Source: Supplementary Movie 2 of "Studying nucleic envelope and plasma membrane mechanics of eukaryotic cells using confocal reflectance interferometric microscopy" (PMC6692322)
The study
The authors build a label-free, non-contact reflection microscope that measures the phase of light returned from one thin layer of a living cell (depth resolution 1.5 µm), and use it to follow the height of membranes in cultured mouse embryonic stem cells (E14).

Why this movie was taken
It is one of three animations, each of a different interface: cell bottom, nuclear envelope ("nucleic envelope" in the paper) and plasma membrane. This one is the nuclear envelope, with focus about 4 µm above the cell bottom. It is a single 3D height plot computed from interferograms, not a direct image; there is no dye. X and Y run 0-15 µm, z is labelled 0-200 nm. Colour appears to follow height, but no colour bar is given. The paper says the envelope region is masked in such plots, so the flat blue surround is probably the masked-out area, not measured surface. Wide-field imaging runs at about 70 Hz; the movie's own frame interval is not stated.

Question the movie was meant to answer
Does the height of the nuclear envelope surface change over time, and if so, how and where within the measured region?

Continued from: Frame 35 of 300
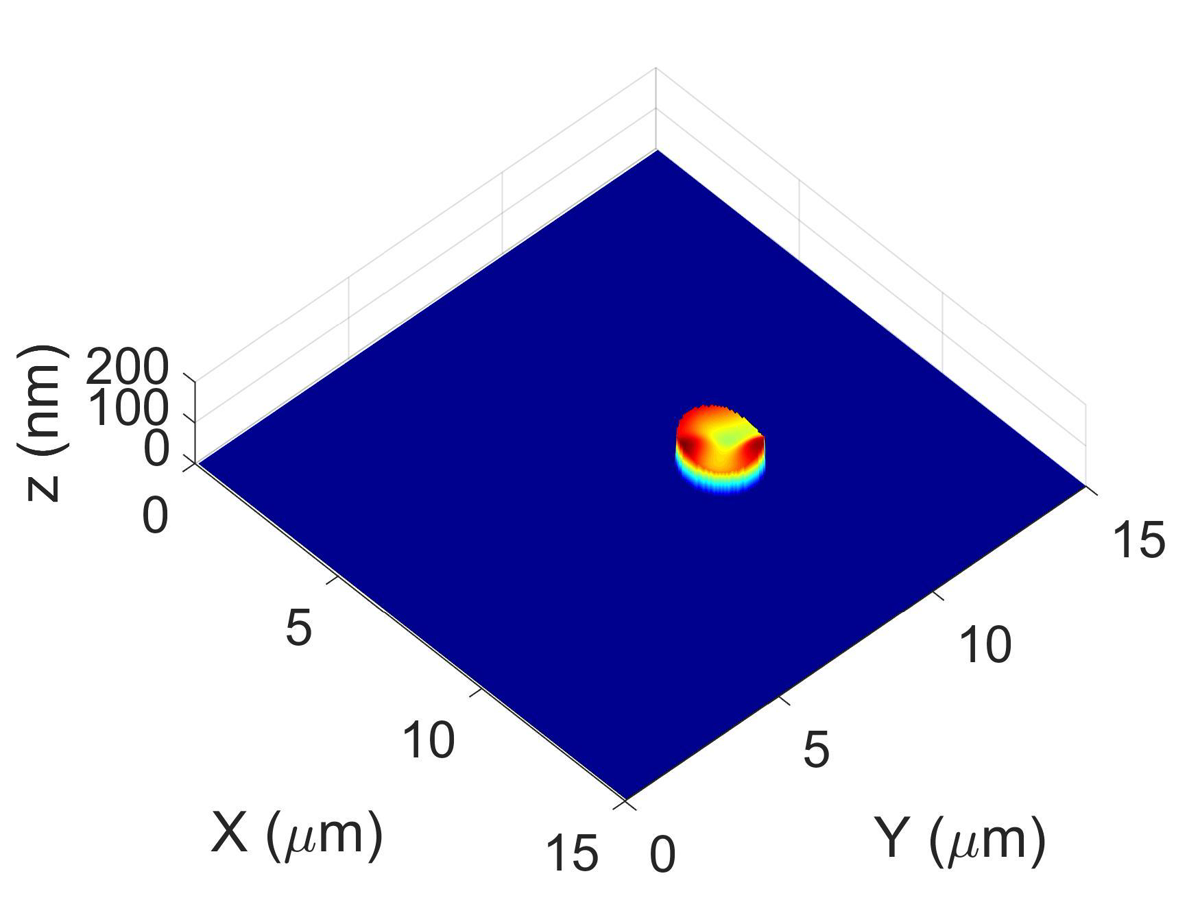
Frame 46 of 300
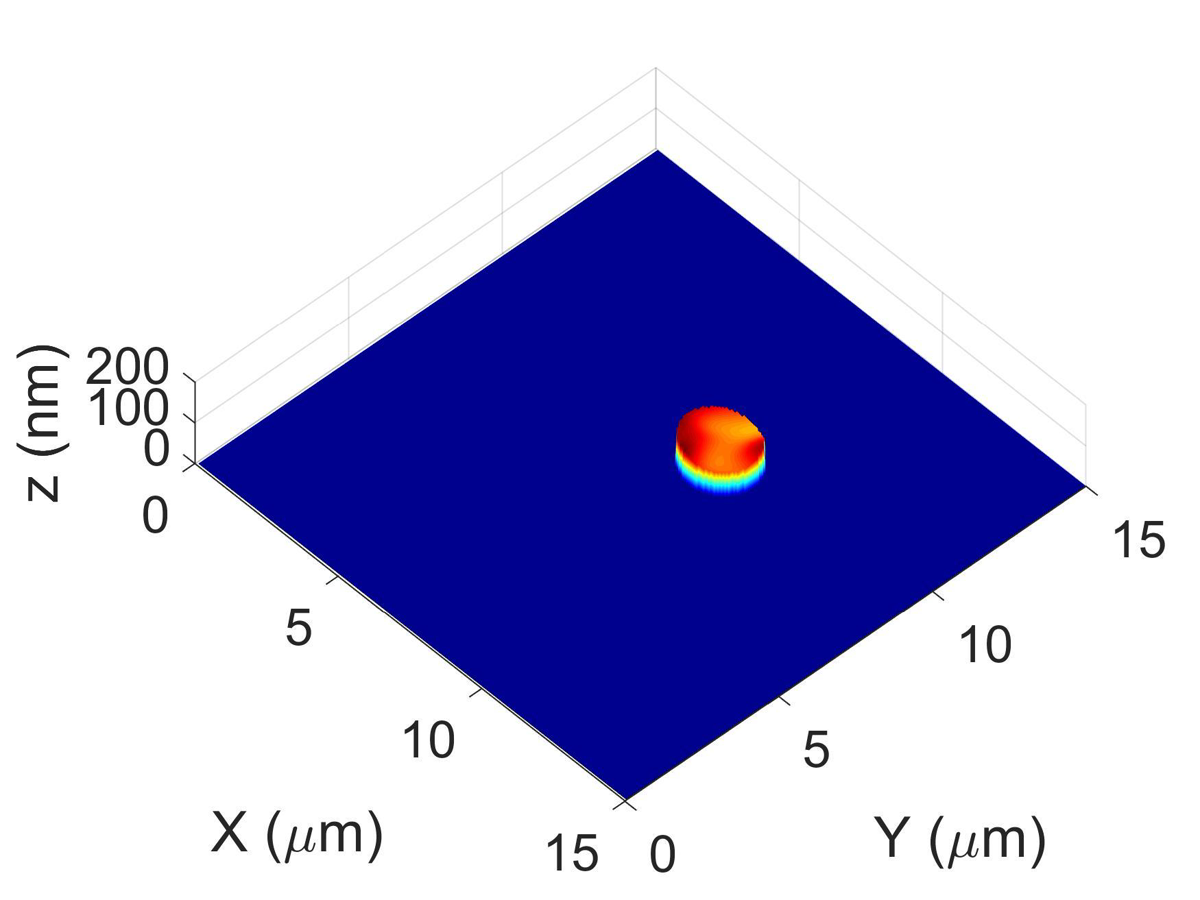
The nuclear envelope flattens further, to its smoothest state so far, and stays near it. The hollow that had survived in the middle rises by about 8 nm until it is level with the far and near rims, while both high areas sink by about 5 nm. Relief falls from about 30 to 18 nm. Most of this happens in the first few frames; for the rest of the interval the patch stays nearly flat. The lowest ground now lies at the far rim beside one high area, and the opposite high area has spread along its own rim, leaving a faint saddle with a slight tilt.

The far and near rims hold their height to within about 1 nm while the centre rises and the peaks fall, so this is a true loss of curvature rather than a lift of the nucleus.

The near disappearance of the hollow shows that much of the central depression was fluctuation; the standing shape is probably the two peaks with low ground toward the far rim. Tension and lamina elasticity would favour such smoothing, but a slow cytoskeletal or chromatin force could also hold the envelope flatter.

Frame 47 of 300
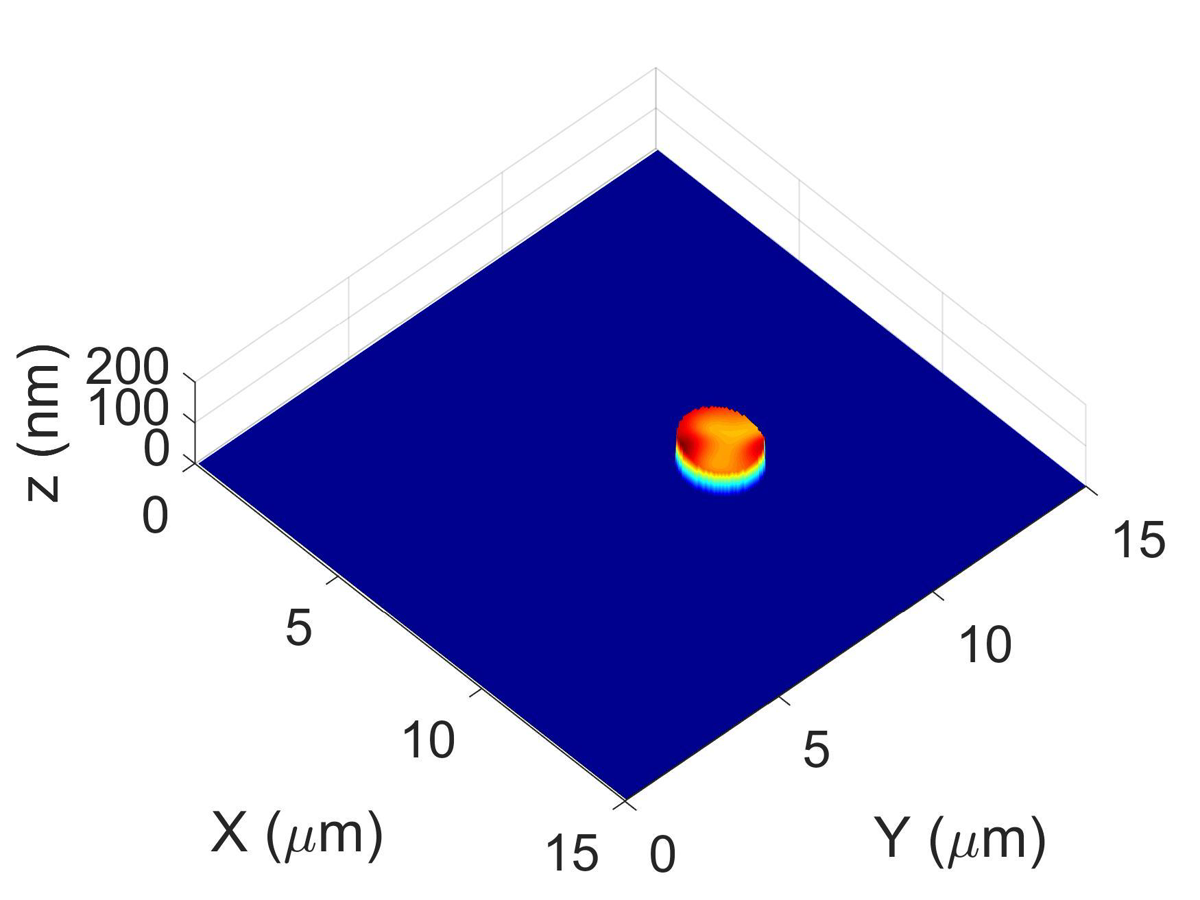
The nuclear envelope stays in its flat state, with only a slight reshaping. The high area that had spread along its rim draws back to a more compact peak, losing about 3 nm on its far side and gaining 1 to 2 nm at its top, while the opposite one changes by less than 1 nm. The centre sinks by about 1 nm, enough to show a faint trough joining the low ground at the far rim to the near rim. Relief goes from about 18 to 20 nm.

These changes are no larger than the usual difference between neighbouring frames, so they do not show that the flattening is ending. The trough looks clearer than it is because the colour scale follows the regrown peak. That the small relief left is again two peaks with lower ground between them supports a standing saddle beneath the fluctuation. A soft envelope jostled about such a shape would look like this, though thermal and brief active forces remain unseparated, and a slow force holding it flat is neither supported nor excluded.

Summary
The nuclear envelope of this living mouse embryonic stem cell behaves as a soft surface bending reversibly about an uneven resting shape. Its paired membranes and lamina resist bending, fluid on both sides damps it, and heat, chromatin or the cytoskeleton could drive it; the movie does not separate these drivers. In HeLa cells, nuclear flickering has been attributed to thermal motion plus forces from inside the nucleus, modified by the cytoskeleton (PMC10338514).

In a patch about 2 µm wide, two high areas at opposite edges flank a central depression. Relief grew from about 36 nm at frame 1 to 44 at frame 6, eased to 28 at frame 21, rose to 48 at frame 30 and fell to 18 at frame 46. The flat state lasted about thirty frames. The hollow then returned around frames 87, 200 and 300, with smaller dips near 130 and 265, and flattened again around 105, 170 and 245. Both high areas kept their positions, although their heights varied by several nanometres. Single-frame steps were mostly about 2 nm; the larger swings reached 20 to 30 nm in relief.

The real frame interval is not stated, so I give no seconds or rates.

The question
Yes: the height pattern changes throughout, mostly in and around the centre, which varies by about 5 nm (standard deviation), against about 2 nm along much of the far and near rims. The depression is deepest in frames 26 to 31, almost absent around 46, and deep again near 87, 200 and 300. The high areas also rise and fall, so relief changes from both sides. A uniform shift plus tilt accounts for somewhat more than half of the height variance within the patch; the rest is change of shape, so lifting or rocking of the nucleus or focus drift alone cannot explain the movie.

The colours are rescaled to the highest point of every frame, so colour alone misleads; heights here come from the plotted relief. They are relative to the mask, which is no physical reference. The dips persist for many frames, so independent frame noise is not their cause, but slow phase drift is not excluded.

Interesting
First, the two high areas stay in place while the centre moves. The envelope may be held there by thicker lamina, attached chromatin or LINC-bound cytoskeleton, though undifferentiated mouse embryonic stem cells lack the actin cap fibres that wrap somatic nuclei (PMC3344930). Confidence is low, because both touch the mask edge. Moving or enlarging the mask, then labelling lamin B1, nesprin or heterochromatin, would test this.

Second, the centre sinks and recovers repeatedly in nearly the same place. It could be a locally compliant spot, or simply the bending mode a small patch shows best. Confidence is good for the recurrence, low for a soft spot. Fluctuation maps over more of the nucleus, before and after lamin A expression, would help; ATP depletion or actin inhibition would test active driving.

Third, the flattening after frame 30 looks like a lasting relaxation if one stops there, but the hollow returns, at irregular intervals of tens of frames or more. Slow fluctuation of a damped envelope, intermittent chromatin or cytoskeletal force, or wandering phase could produce this. Confidence is low on the cause. The frame interval, a longer recording and a fixed-cell control would distinguish these.

